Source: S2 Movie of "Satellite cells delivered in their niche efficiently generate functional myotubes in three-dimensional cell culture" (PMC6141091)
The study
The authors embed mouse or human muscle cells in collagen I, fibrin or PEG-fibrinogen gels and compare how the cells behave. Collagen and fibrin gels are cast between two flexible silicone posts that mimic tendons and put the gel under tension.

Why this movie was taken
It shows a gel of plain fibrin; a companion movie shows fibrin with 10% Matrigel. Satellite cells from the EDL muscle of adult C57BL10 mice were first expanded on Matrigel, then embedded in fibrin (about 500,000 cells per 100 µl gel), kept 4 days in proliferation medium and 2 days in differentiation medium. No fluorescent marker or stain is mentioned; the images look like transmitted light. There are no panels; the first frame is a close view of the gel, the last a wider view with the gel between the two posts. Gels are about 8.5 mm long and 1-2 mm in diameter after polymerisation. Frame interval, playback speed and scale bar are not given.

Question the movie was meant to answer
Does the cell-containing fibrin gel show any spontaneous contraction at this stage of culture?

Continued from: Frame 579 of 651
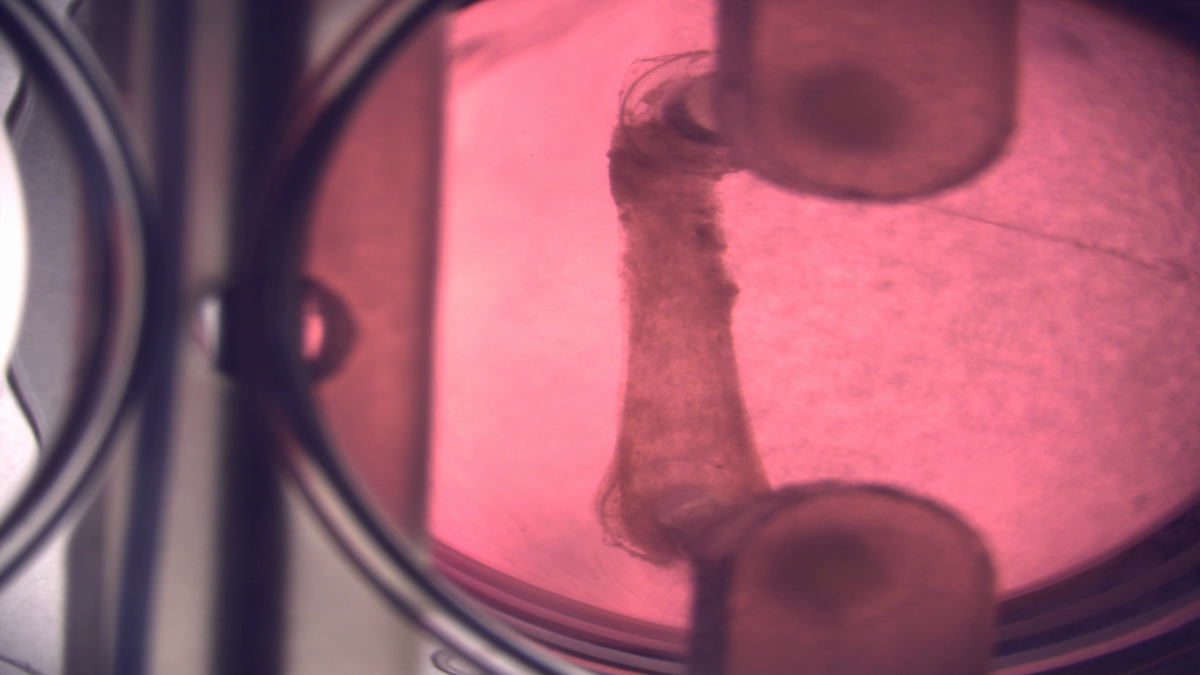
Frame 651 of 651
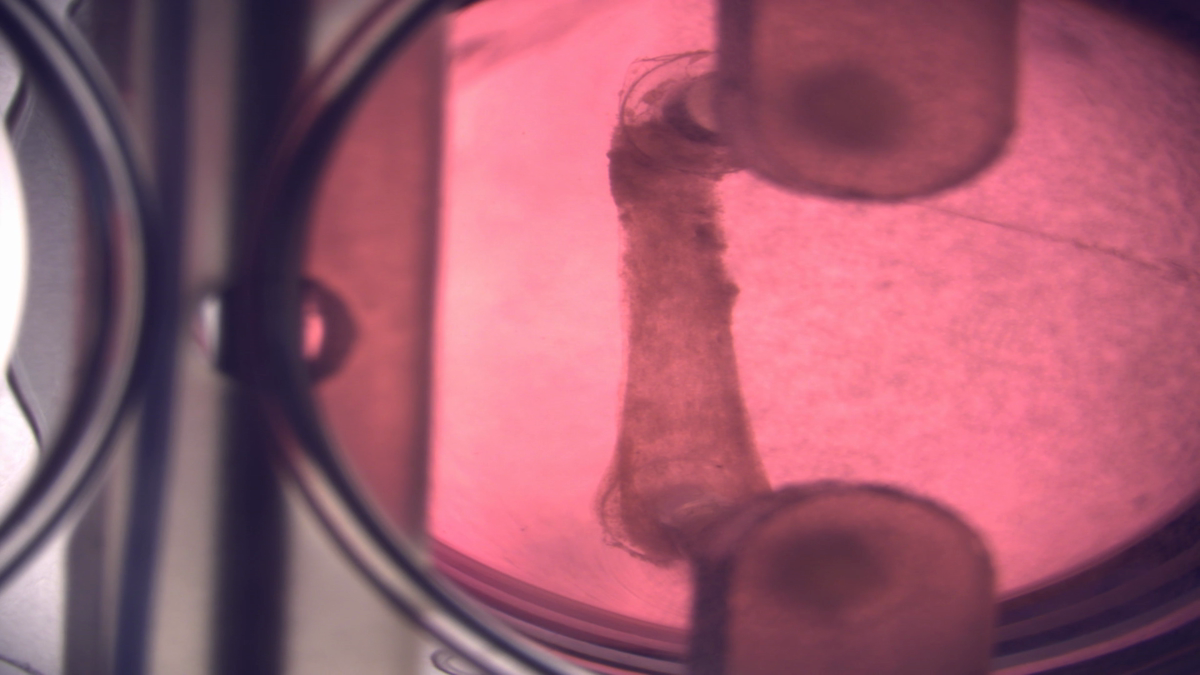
The muscle cells stay mechanically quiet to the end of the movie, with probably another two to three seconds of undisturbed whole-gel view at ordinary video rate. The flexible cylinders at both ends, the waist, the bulge below the sparse attachment, the loose strands and the foot all hold their places to about half a percent of the gel's width. Only the cell-free medium and well wall vary faintly in brightness. In the companion gel with Matrigel, seen at similar magnification, the tissue jerks by several percent of its width many times in a comparable stretch, so twitches of that size would have been obvious here.

For this gel, then, the movie shows no spontaneous contraction after two days of differentiation. The whole recording probably lasts under half a minute, so rare or very weak twitches remain possible.

The cause of the quiet is not visible. Plain fibrin lacks the basement-membrane proteins that Matrigel supplies. On flat fibrin coatings, satellite cells attached poorly and formed myotubes late, and a laminin-entactin complex improved this although laminin alone did not raise attachment (PMC9303748). Slow maturation is therefore a reasonable guess. Electrical stimulation would help separate silent but capable myotubes from immature ones, and staining for sarcomeric proteins would show whether the contractile machinery has assembled.

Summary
Satellite cells hold fibrin through integrins and pull on it with actomyosin while two silicone posts resist. Differentiation should fuse them into myotubes; if sarcomeres, excitable membrane and calcium release mature together, a myotube can twitch without a nerve and tug the matrix.

Here the gel stayed mechanically quiet. The mid-gel was still from frame 1 until just before 139, when the dish was moved, apart from slight tremors that carried the whole field. One anchored end was quiet from about 149 to 257 and the other from 311 to about 421. Zooming from about 421 to 463 could hide small twitches. The settled whole-gel view, from about 517 through 651, showed no movement above about half a percent of the gel's width. The flexible parts of the posts are probably the short cylinders the gel curves around, not the large blocks behind them, and these stayed still too. The bulge and the dark mass above it have nearly the same spacing in frames 1 and 369, so slow shortening there was not detected either. At ordinary video rate the movie probably lasts about 20-25 seconds. Fusion and sarcomeres were never resolved.

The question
No spontaneous contraction is visible, so the movie answers the question clearly for visible movement during this recording, but only partly for the culture stage. The best close evidence is frames 1-133, 151-253 and 313-417, where local landmarks keep their spacing. Frames 517-651 show the whole gel and both posts at rest. The companion gel of fibrin with 10% Matrigel gives the contrast: at similar magnification its tissue jerks by several percent of its width, many times over, and swings a post cylinder while the block behind it stays put. Contractions like those would have been seen here. The shifts around 139 and 497 carry everything together, and the size changes at 421-463 come from zooming. Rare, weak or deep twitches could be missed, one gel cannot represent all fibrin cultures, and immature myotubes cannot be told from silent mature ones.

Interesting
1. The loop of gel around the near post is sparse on its outer side: a transparent mesh with dark clumps replaces dense gel (frames 437-447). Cell-activated plasmin may have dissolved fibrin, or it tore or filled poorly. The companion gel, which contracts, also has a thin, transparent stretch beside one post, so such a gap does not by itself explain the silence. Daily imaging of labelled fibrin, with and without aprotinin, would test the cause.

2. The two margins differ. One is thin and smooth with faint rows of specks; the other carries ragged dense masses (frames 1, 369). Uneven settling, clustering or stress could produce this. I am confident of the asymmetry, but not that the specks are aligned cells. Nuclear, actin and myosin staining with optical sectioning would show cell density, alignment and fusion.

3. The gel is narrow along the half nearer the sparse attachment and flares to about one and a half times that width near the far post (frame 601). Uneven traction, fibrin loss or casting could explain it. The shape is certain, its cause unknown. Imaging from casting onward, with blebbistatin-treated and cell-free gels, would separate these, and post deflection upon relaxing the cells would measure steady tension.

